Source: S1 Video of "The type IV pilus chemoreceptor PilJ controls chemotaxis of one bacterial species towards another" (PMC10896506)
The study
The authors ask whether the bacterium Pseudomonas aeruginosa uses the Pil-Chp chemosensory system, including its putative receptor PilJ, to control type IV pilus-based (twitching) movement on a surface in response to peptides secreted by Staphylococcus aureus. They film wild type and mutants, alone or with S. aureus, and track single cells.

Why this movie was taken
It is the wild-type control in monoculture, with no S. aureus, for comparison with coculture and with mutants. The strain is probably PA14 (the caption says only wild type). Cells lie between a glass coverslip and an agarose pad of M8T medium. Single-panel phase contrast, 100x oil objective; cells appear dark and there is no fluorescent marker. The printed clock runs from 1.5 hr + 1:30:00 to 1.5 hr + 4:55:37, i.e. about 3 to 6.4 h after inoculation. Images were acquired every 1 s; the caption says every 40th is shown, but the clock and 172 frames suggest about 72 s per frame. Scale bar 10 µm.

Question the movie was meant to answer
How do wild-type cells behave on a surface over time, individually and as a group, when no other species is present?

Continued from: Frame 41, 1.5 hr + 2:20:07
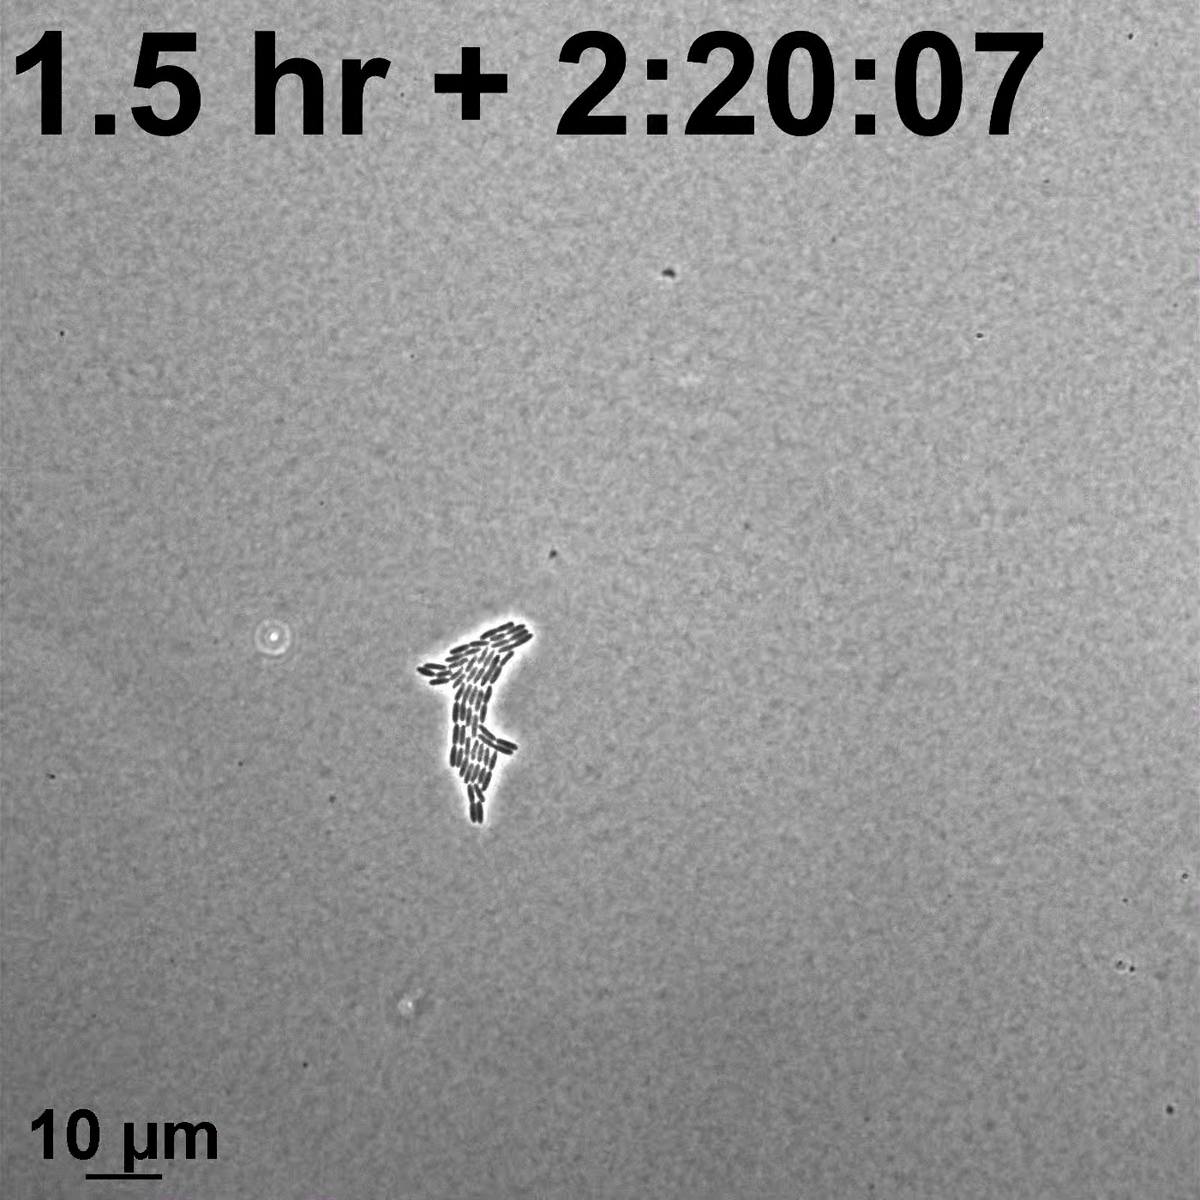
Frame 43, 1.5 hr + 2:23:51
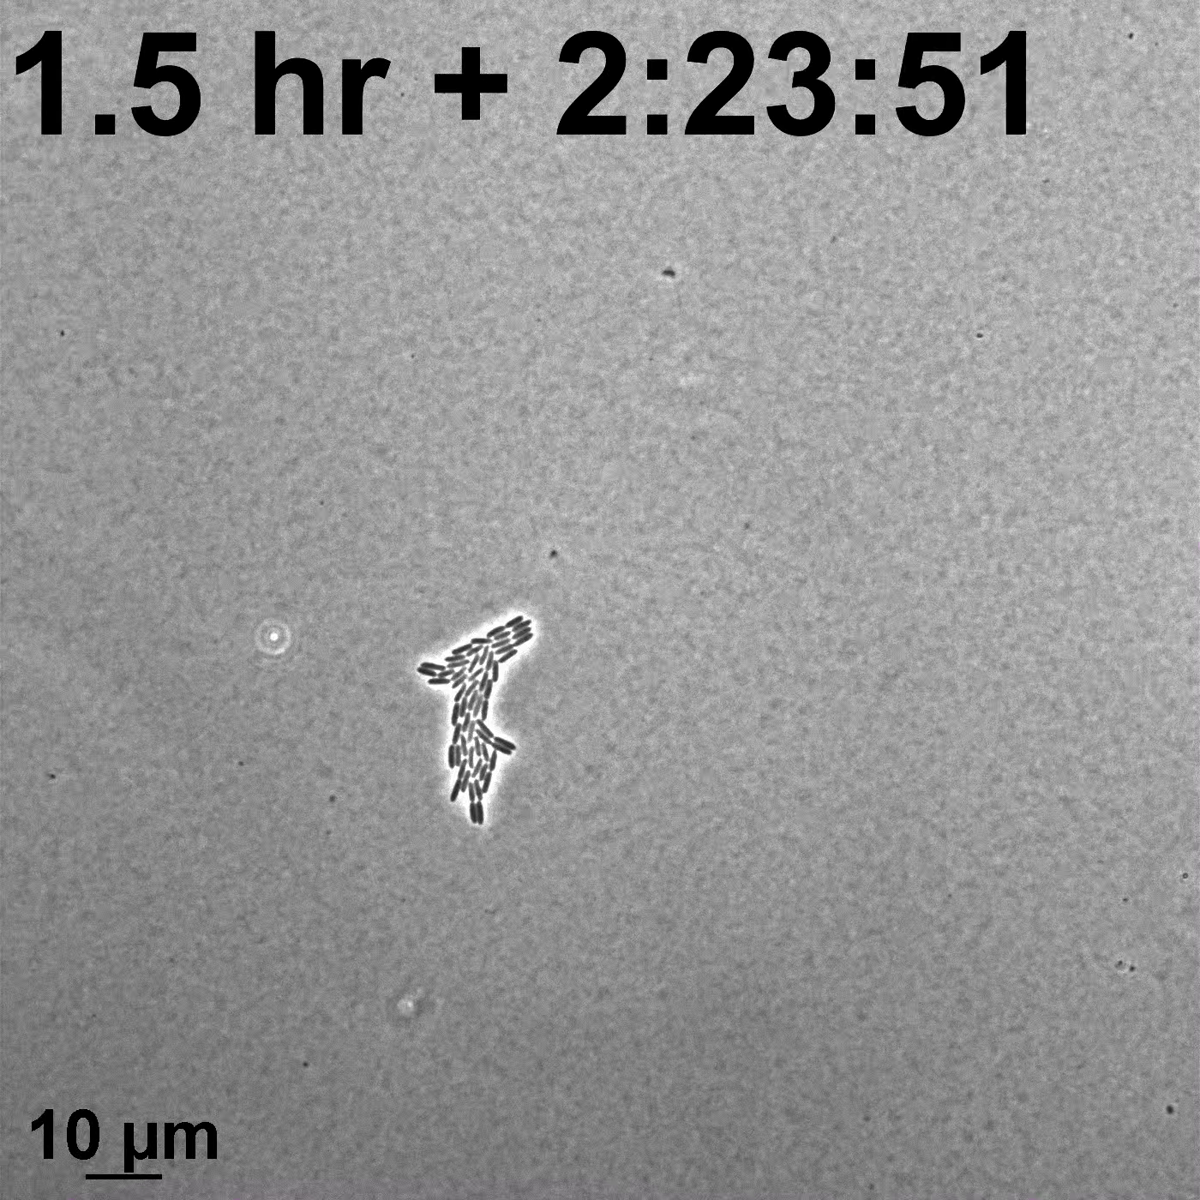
The tight order near the narrow tip proves temporary: by 2:23:06 its parallel files have loosened again. One flank rod has slid or pivoted so that its free pole juts about 2 µm beyond the former taper, and rods beside it now meet at angles with gaps between them. The tip pair itself barely moves.

At a 45 min doubling time, each rod should lengthen by only about 6% here, a fraction of a micrometre, so elongation alone does not readily explain this displacement. Growth under compression could buckle the files and push a flank rod outward; pilus retraction at its free pole could do the same.

At the broad end, the outer rods turn together into a steeper parallel bundle and advance by less than 1 µm, while the side branch stays splayed. The alignment noted earlier is therefore not a settled state, but sisters rearrange without breaking away, and the colony remains about 27 µm long.

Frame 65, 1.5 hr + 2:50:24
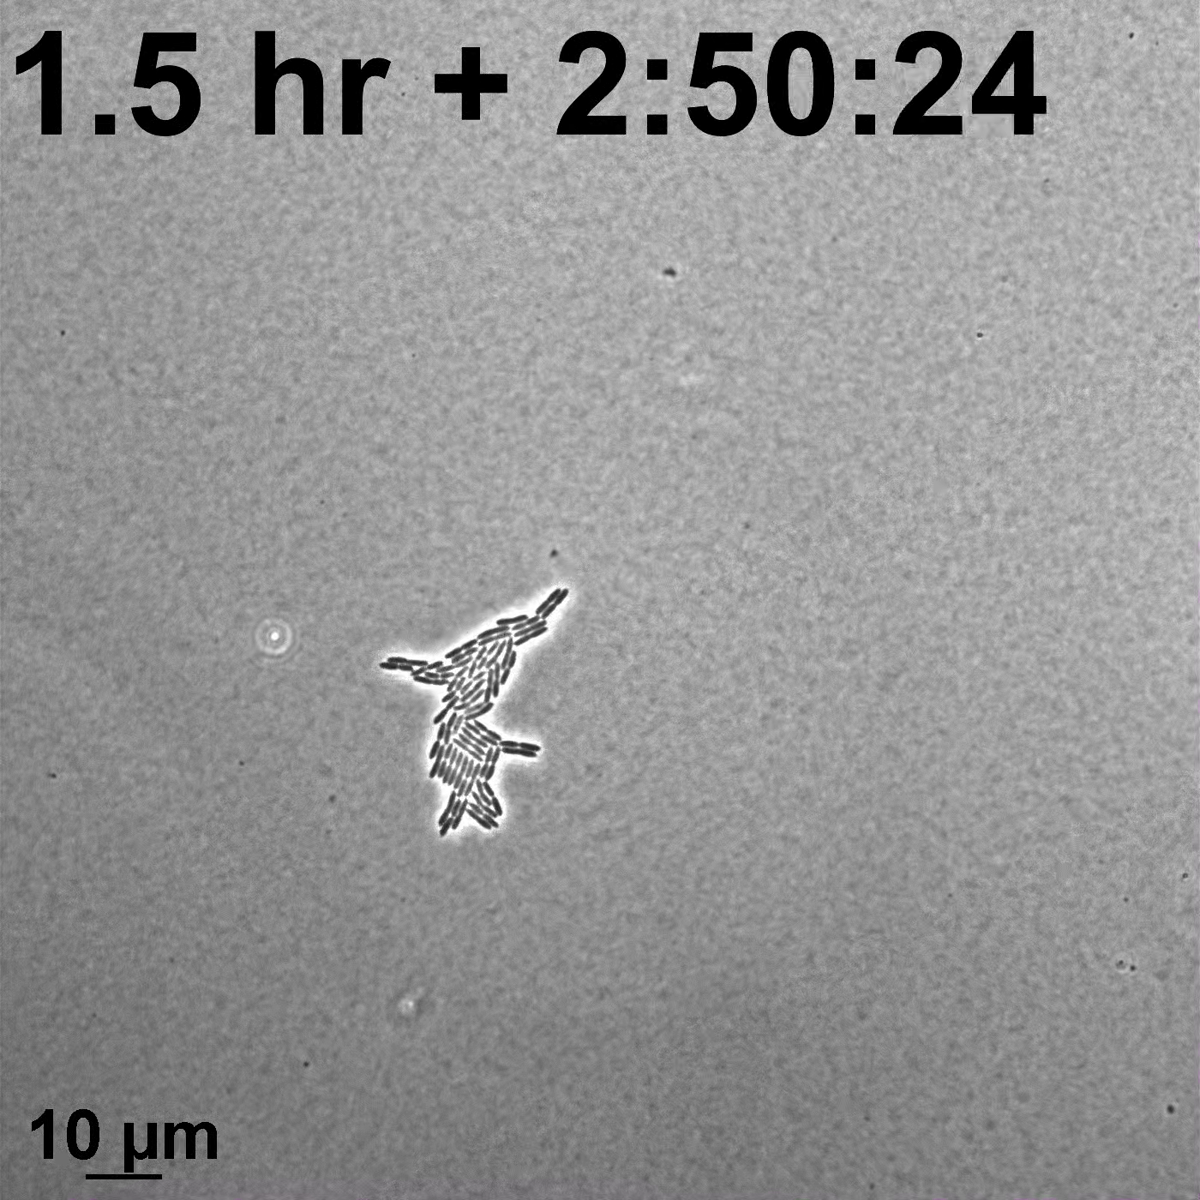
Outer *P. aeruginosa* rods now lead aligned arms into open surface, while the core keeps multiplying. The colony lengthens from about 28 to 37 µm over 27 min. Cell-covered area rises by about half, as a 45 min doubling time predicts, so growth can pay for much of this.

Some movement is too fast for growth. At the broad end, the leading side-by-side pair moves out about 3 µm between 2:35:13 and 2:37:30, after little advance before and with only slow gain afterwards. A 10 µm file would elongate by less than 0.5 µm in that time. On the side branch, the leading rod shoots out about 1.6 µm by 2:29:09 and slides back 1.2 µm within the next 45 s. Elongation cannot reverse, so this out-and-back is the best evidence so far for pili, perhaps pulling alternately at opposite poles, although elastic recoil through contacts remains possible.

Otherwise the side branch and the flank arm extend gradually, fitting growth pressure plus some sliding. The lower body thickens into a broad parallel rank, and the narrow tip splits into two bundles. The arms point in different directions, giving no sign of one shared cue. Their paired rods resemble the start of the rafts that lead twitching colonies elsewhere, yet none detaches.

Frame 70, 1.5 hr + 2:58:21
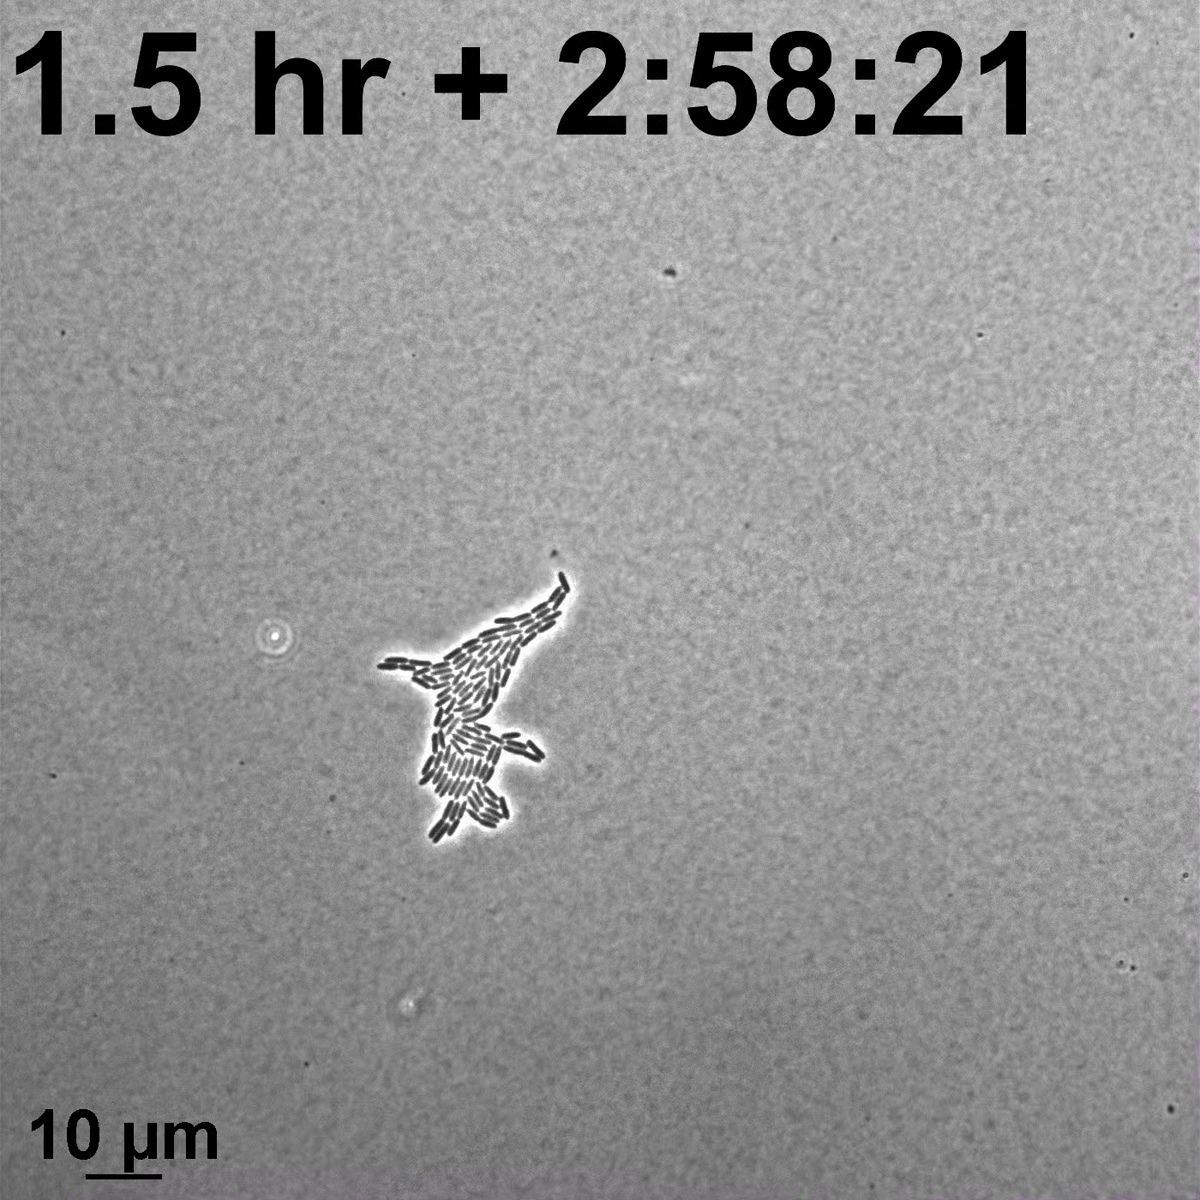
The leading *P. aeruginosa* rods are now changing partners and steering at the broad end, though they remain attached to their sisters. Between 2:52:33 and 2:55:26 the side-by-side pair slides into a staggered file. The front rod becomes more upright, then by 2:58:21 swings past its former heading, turning by roughly 60° in all while its rear pole keeps contact.

Elongation by about 13%, expected at a 45 min doubling time, cannot by itself turn a rod whose front pole is free. Lateral pilus pulls at that pole could do so, but a push on its rear pole from growing neighbours would also work.

The flank arm's pair stays parallel until 2:56:10, then splays apart by 2:58:21, while the bundles at the former narrow tip fan out more gradually. The side branch barely moves. The paired rods thus look less like a stable raft than I suggested, and unequal, local forces fit better than a coordinated advance.

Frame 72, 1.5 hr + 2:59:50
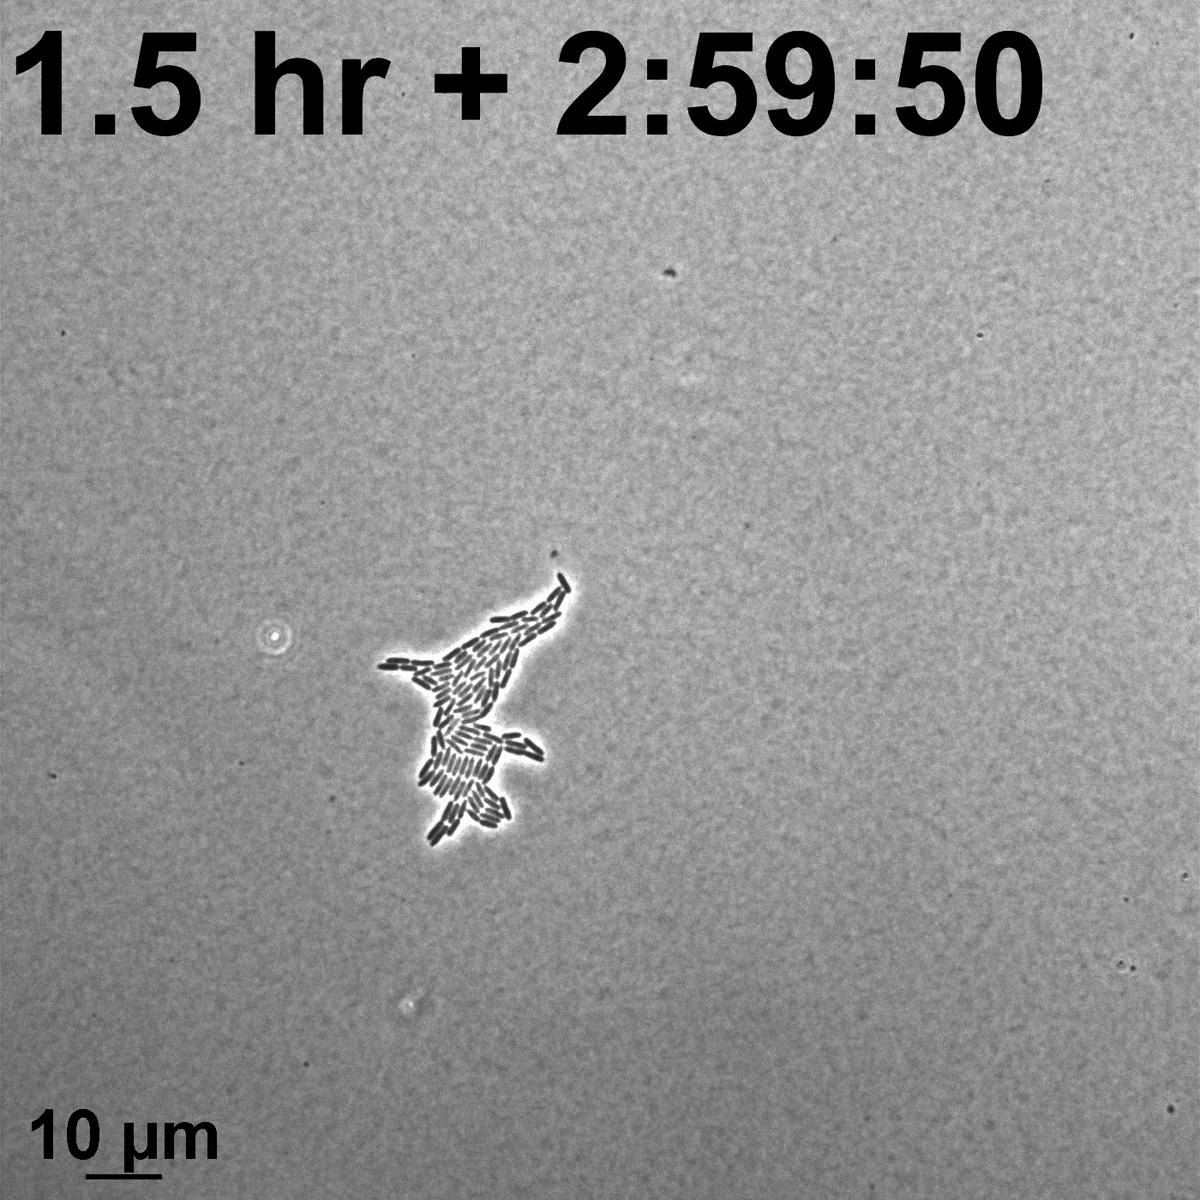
The microcolony mostly holds its shape over these 89 s, with small outward slips at its edge. The leading rod at the broad end keeps the heading it swung into by 2:58:21, so that turn was neither an oscillation nor the start of a run. Something probably holds it there, such as adhesion to the surface or to the sister at its rear pole, and no sustained pilus pull carries it on.

A rod on the side of that arm now juts farther from its neighbours, by roughly 1 µm or less, and one bundle at the former narrow tip advances about 0.5 µm along its length. At a 45 min doubling time each rod lengthens by only about 2%, but elongation summed along aligned cells could supply the bundle's advance; the side rod more likely slid. The flank arm stays splayed, the side branch barely moves and no cell detaches. Movement therefore still comes as brief local steps separated by pauses.

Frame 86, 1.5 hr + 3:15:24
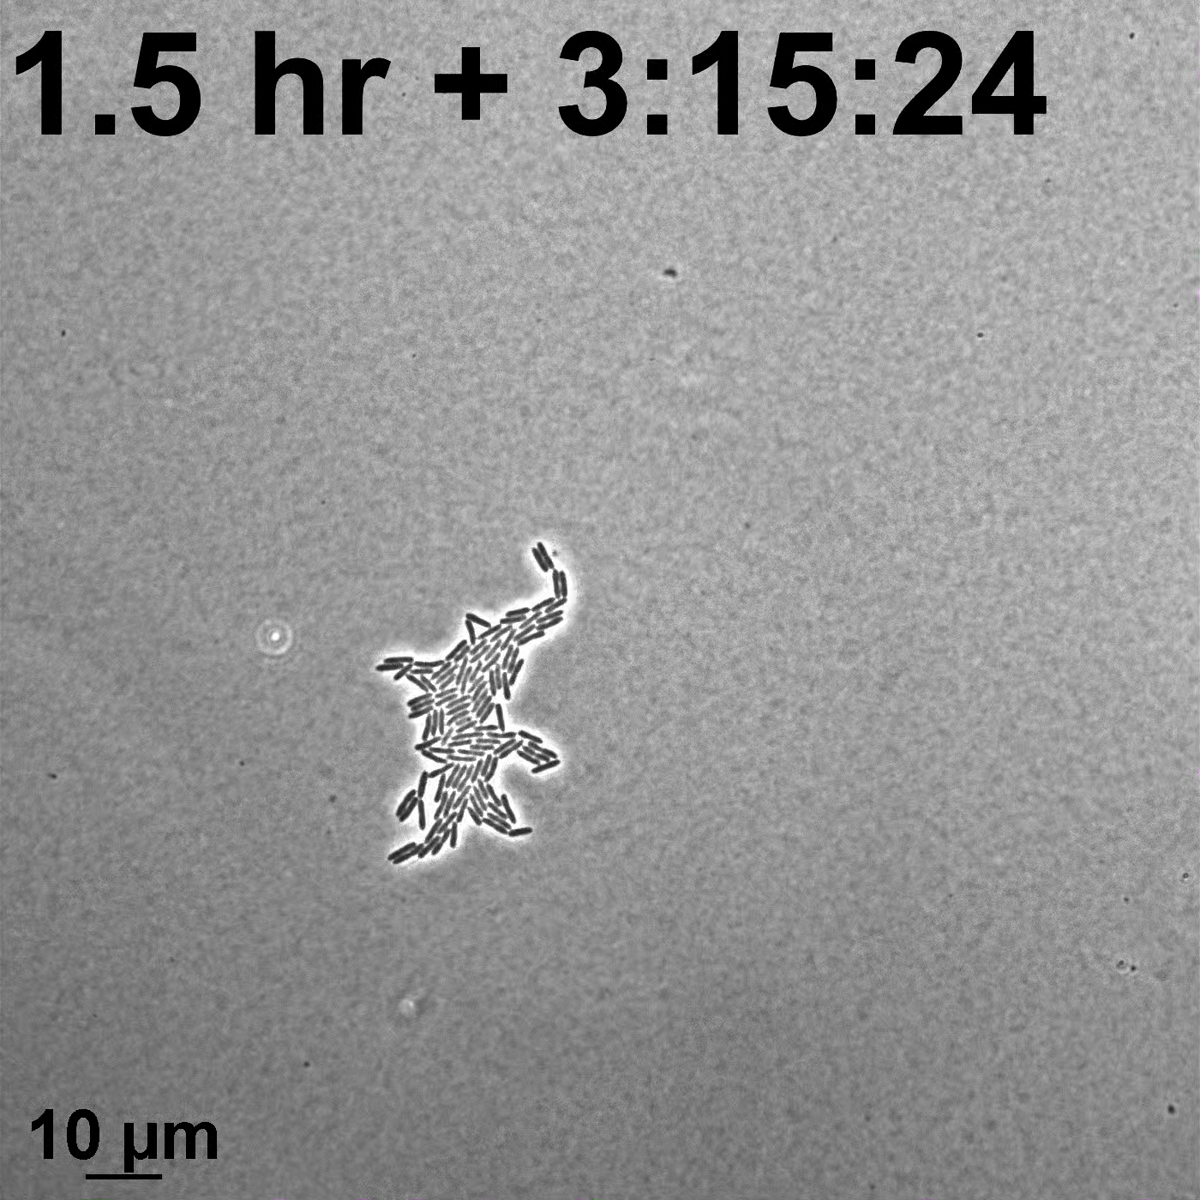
Individual *P. aeruginosa* rods now pull the microcolony looser from several edges, so active twitching looks more likely than before. At the broad end, the leading rods advance nearly 5 µm, but in steps: about 2 µm between 3:07:13 and 3:08:41, a near pause, then further advance and turning by 3:13:54. By 3:15:24 two rods again lie side by side at the front, joined to the colony by only a slender file. The heading held at 2:59:50 was therefore a pause before further travel.

Near the former narrow tip, rods begin to peel from the body's flank by 3:07:13, leaving open gaps, and the broad parallel rank breaks up. The neighbouring bundle swings outward by several micrometres, mostly between 3:10:54 and 3:13:54.

Growth pressure tends to close gaps, although buckling can open some. Pilus retraction at free poles would better explain peeling and stepwise advance, but pili remain unseen. Contact with sisters probably still restrains these rods, since none clearly leaves.

